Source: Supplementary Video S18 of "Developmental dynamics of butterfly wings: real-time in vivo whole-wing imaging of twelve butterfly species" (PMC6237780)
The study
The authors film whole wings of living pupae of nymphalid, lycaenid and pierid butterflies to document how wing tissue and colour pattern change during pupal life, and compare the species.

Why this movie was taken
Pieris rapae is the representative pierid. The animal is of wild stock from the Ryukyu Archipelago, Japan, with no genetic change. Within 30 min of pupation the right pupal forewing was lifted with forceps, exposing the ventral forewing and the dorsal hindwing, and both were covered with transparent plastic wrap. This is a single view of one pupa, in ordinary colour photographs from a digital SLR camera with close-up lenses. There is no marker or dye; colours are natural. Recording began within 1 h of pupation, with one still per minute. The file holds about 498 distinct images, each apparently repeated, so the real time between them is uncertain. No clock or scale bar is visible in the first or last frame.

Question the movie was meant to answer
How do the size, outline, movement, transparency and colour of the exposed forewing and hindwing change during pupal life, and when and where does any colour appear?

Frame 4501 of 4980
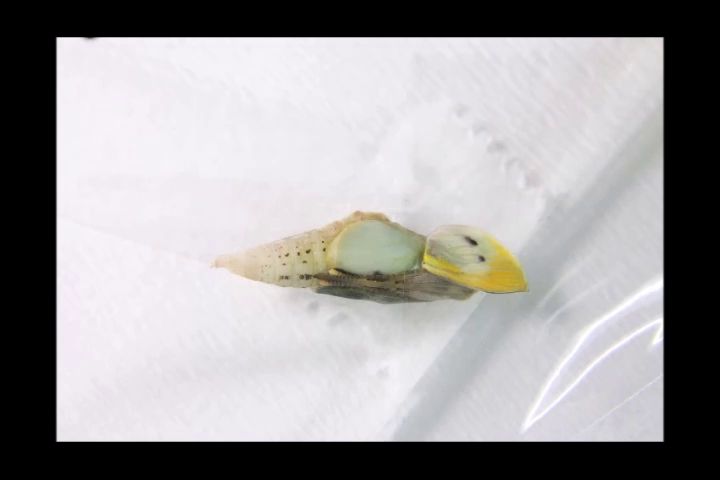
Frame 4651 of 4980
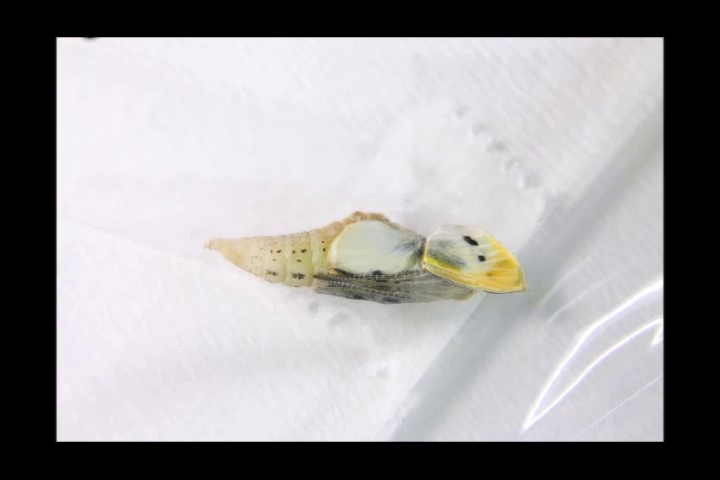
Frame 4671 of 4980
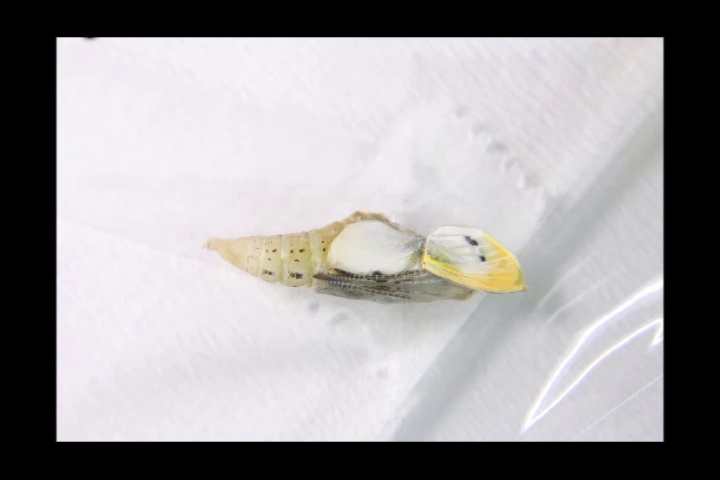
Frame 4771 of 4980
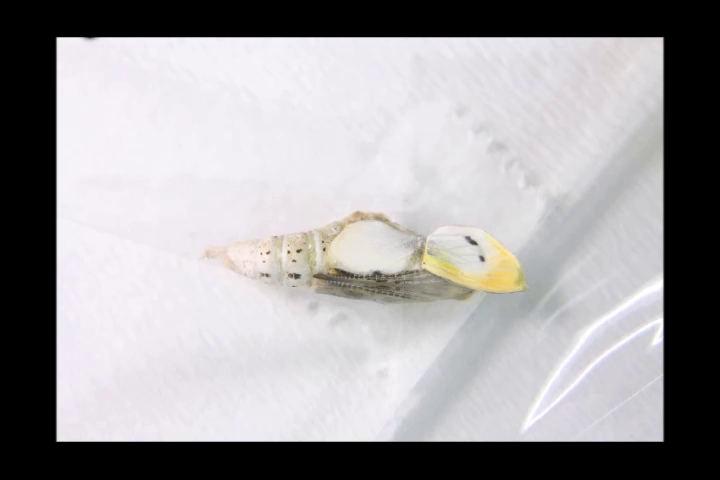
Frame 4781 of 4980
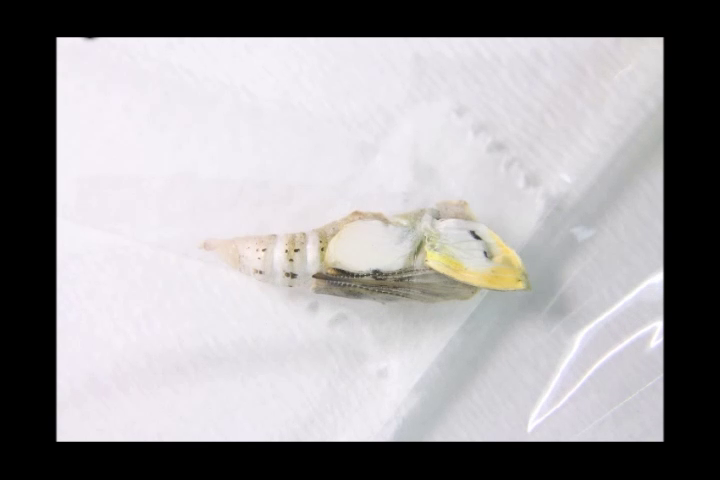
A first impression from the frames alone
The wings whiten abruptly while dark dusting that has just appeared weakens. The hindwing is grey-green at 4545, milky with strong basal dusting at 4651, and clean white with much weaker dusting at 4671. The forewing centre whitens in the same short interval. Melanin does not normally vanish, so an optical change is likelier than pigment turnover: air replacing moulting fluid would make dry scales scatter light and veil dark scales beneath or on the opposite face. White pterin may therefore be in place before the wing looks white.

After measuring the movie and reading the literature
Butterfly wings whiten as if drying before emergence
A few hours before a cabbage white emerges, its wings suddenly turn bright white and its black marks turn paler, most likely because air replaces liquid around the finished wing scales rather than because pigment is lost.

What cannot be tested comes first. These are colour photographs: no rewetting, spectrum or pigment assay is possible, so the cause below is inferred.

What is seen is solid. Around frames 4627-4690 the P. rapae wings change from greenish and glassy to opaque white. Hindwing brightness nearly doubles in linear light while nearby white card and the animal's position stay constant. All three dark marks measured look paler against their surroundings. In only one of the three, the forewing dusting, does the absolute difference shrink; in the hindwing dusting and the black spot it grows, because the pale area gains more light than the dark one. 'Dusting weakens' is therefore mostly a relative effect, and not a sign of vanishing melanin.

The change resembles drying. Light is added to black, white and yellow parts and to the appendages. It spreads as branches, stripes and patches in four of four movies mapped. It appears late in four of four other movies opened, three cleanly and V. indica weakly, one pupa each, including an unoperated P. rapae. In a related Pieris, black scales lack the pterin granules of white scales, so new white pigment is a poor account of paler spots. I put a wet-to-dry optical change at about 0.85, and air replacing moulting fluid at about 0.7. Lifting of the pupal cuticle as a film would look the same and is not excluded.

Some measurements go against a simple veil of scattered light. The hindwing regression slope exceeds one, as it does in a pre-event control; only the positive intercept is specific to the event. The black spot in S19 later lost about half of its gain, and the Z. maha hindwing fell slightly. The apparent two-step rise occurs in two of three hindwing regions of one pupa and did not repeat in J. almana or Z. maha, so it scores low.

The reader's last step, that white pterin is already present, is untested: its absorption is ultraviolet.

The source paper prints the event in Fig. 10a (9301 to 9401), Fig. 10b and Fig. 1a, and names a pre-eclosion stage, but the text read gives no description or cause. Loss of moulting fluid before emergence is already known; a moth MRI study discusses it. What remains is a measured wing-colour case in a few pupae, and a caution: late pupal whiteness and blackness should not be read directly as pigment amount.

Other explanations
1) Rapid leucopterin deposition (about 0.05 as main cause): fits white areas; against it, black spots, yellow margin and appendages brighten too and 3 non-pierid movies brighten. A simultaneous smaller pterin contribution is not excluded. 2) Melanin or scale loss (<0.02): fits the relative fade, the only absolute fade being forewing dusting (1 of 3); against it, marks keep place and absolute contrast rises in 2 of 3. 3) Exposure, compression or splice (<0.01): card steady in S18; change is staged across the wing. 4) Cuticle lifting off as a film, giving an air gap without fluid resorption (about 0.15): fronts fit it equally well; nothing here excludes it, and it is also a wet-to-dry change. 5) Wrap or operation artefact (about 0.02): against it, S19 was unoperated (1 pupa). 6) Withdrawal of green haemolymph (about 0.3 as contributor, <0.05 alone): fits loss of green; does not explain brightening of black and yellow areas.

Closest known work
Nearest opened: PMC6237780 (source), which prints the same event and names a pre-eclosion stage; what is left is the measured kinetics, the fading of black marks, the spreading fronts and the optical account. PMC8776771 (opened by keyword): moth MRI; liquid-filled leg sheaths, liquid shifts in the last two days, authors suggest resorbed moulting fluid in the labial glands and cite Cornell & Pan 1983 on its disappearance in Manduca; same physiology, no wing colour. PMC8320941 (opened by keyword): Z. maha, same group, repeats the fifth stage; no drying account in passages read. PMC3931798 (opened by keyword): J. orithya time-lapse; no late lightening in passages read. PMC9164424 (opened by keyword): P. canidia, granules in white but not black scales; no time course of whitening. PMC4083278 (abstract only): adult structural colour shifts with surrounding refractive index.

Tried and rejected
Uniform-veil regression: fails on the hindwing; forewing slopes 0.70-0.94; S19 slopes 1.05-1.09 (r about 0.7), so also not a simple veil. Pre-event controls: intercepts -0.13 to 0.00 against +0.09 to +0.40 in the event. Exposure and drift rejected. Pierid-only pterin event rejected as main cause. S3 hindwing-base rise at 4681-4825 discarded because background rose too. Two-step drying did not repeat in S1 (smooth rise over 5086-5140) or S12 (one rise, t10-90 4075-4089), a check. 'Lightened marks stay light' was withdrawn: the S19 spot lost about half of its gain. Ten searches of open titles and abstracts found no description of the fading; that is weak evidence of absence.

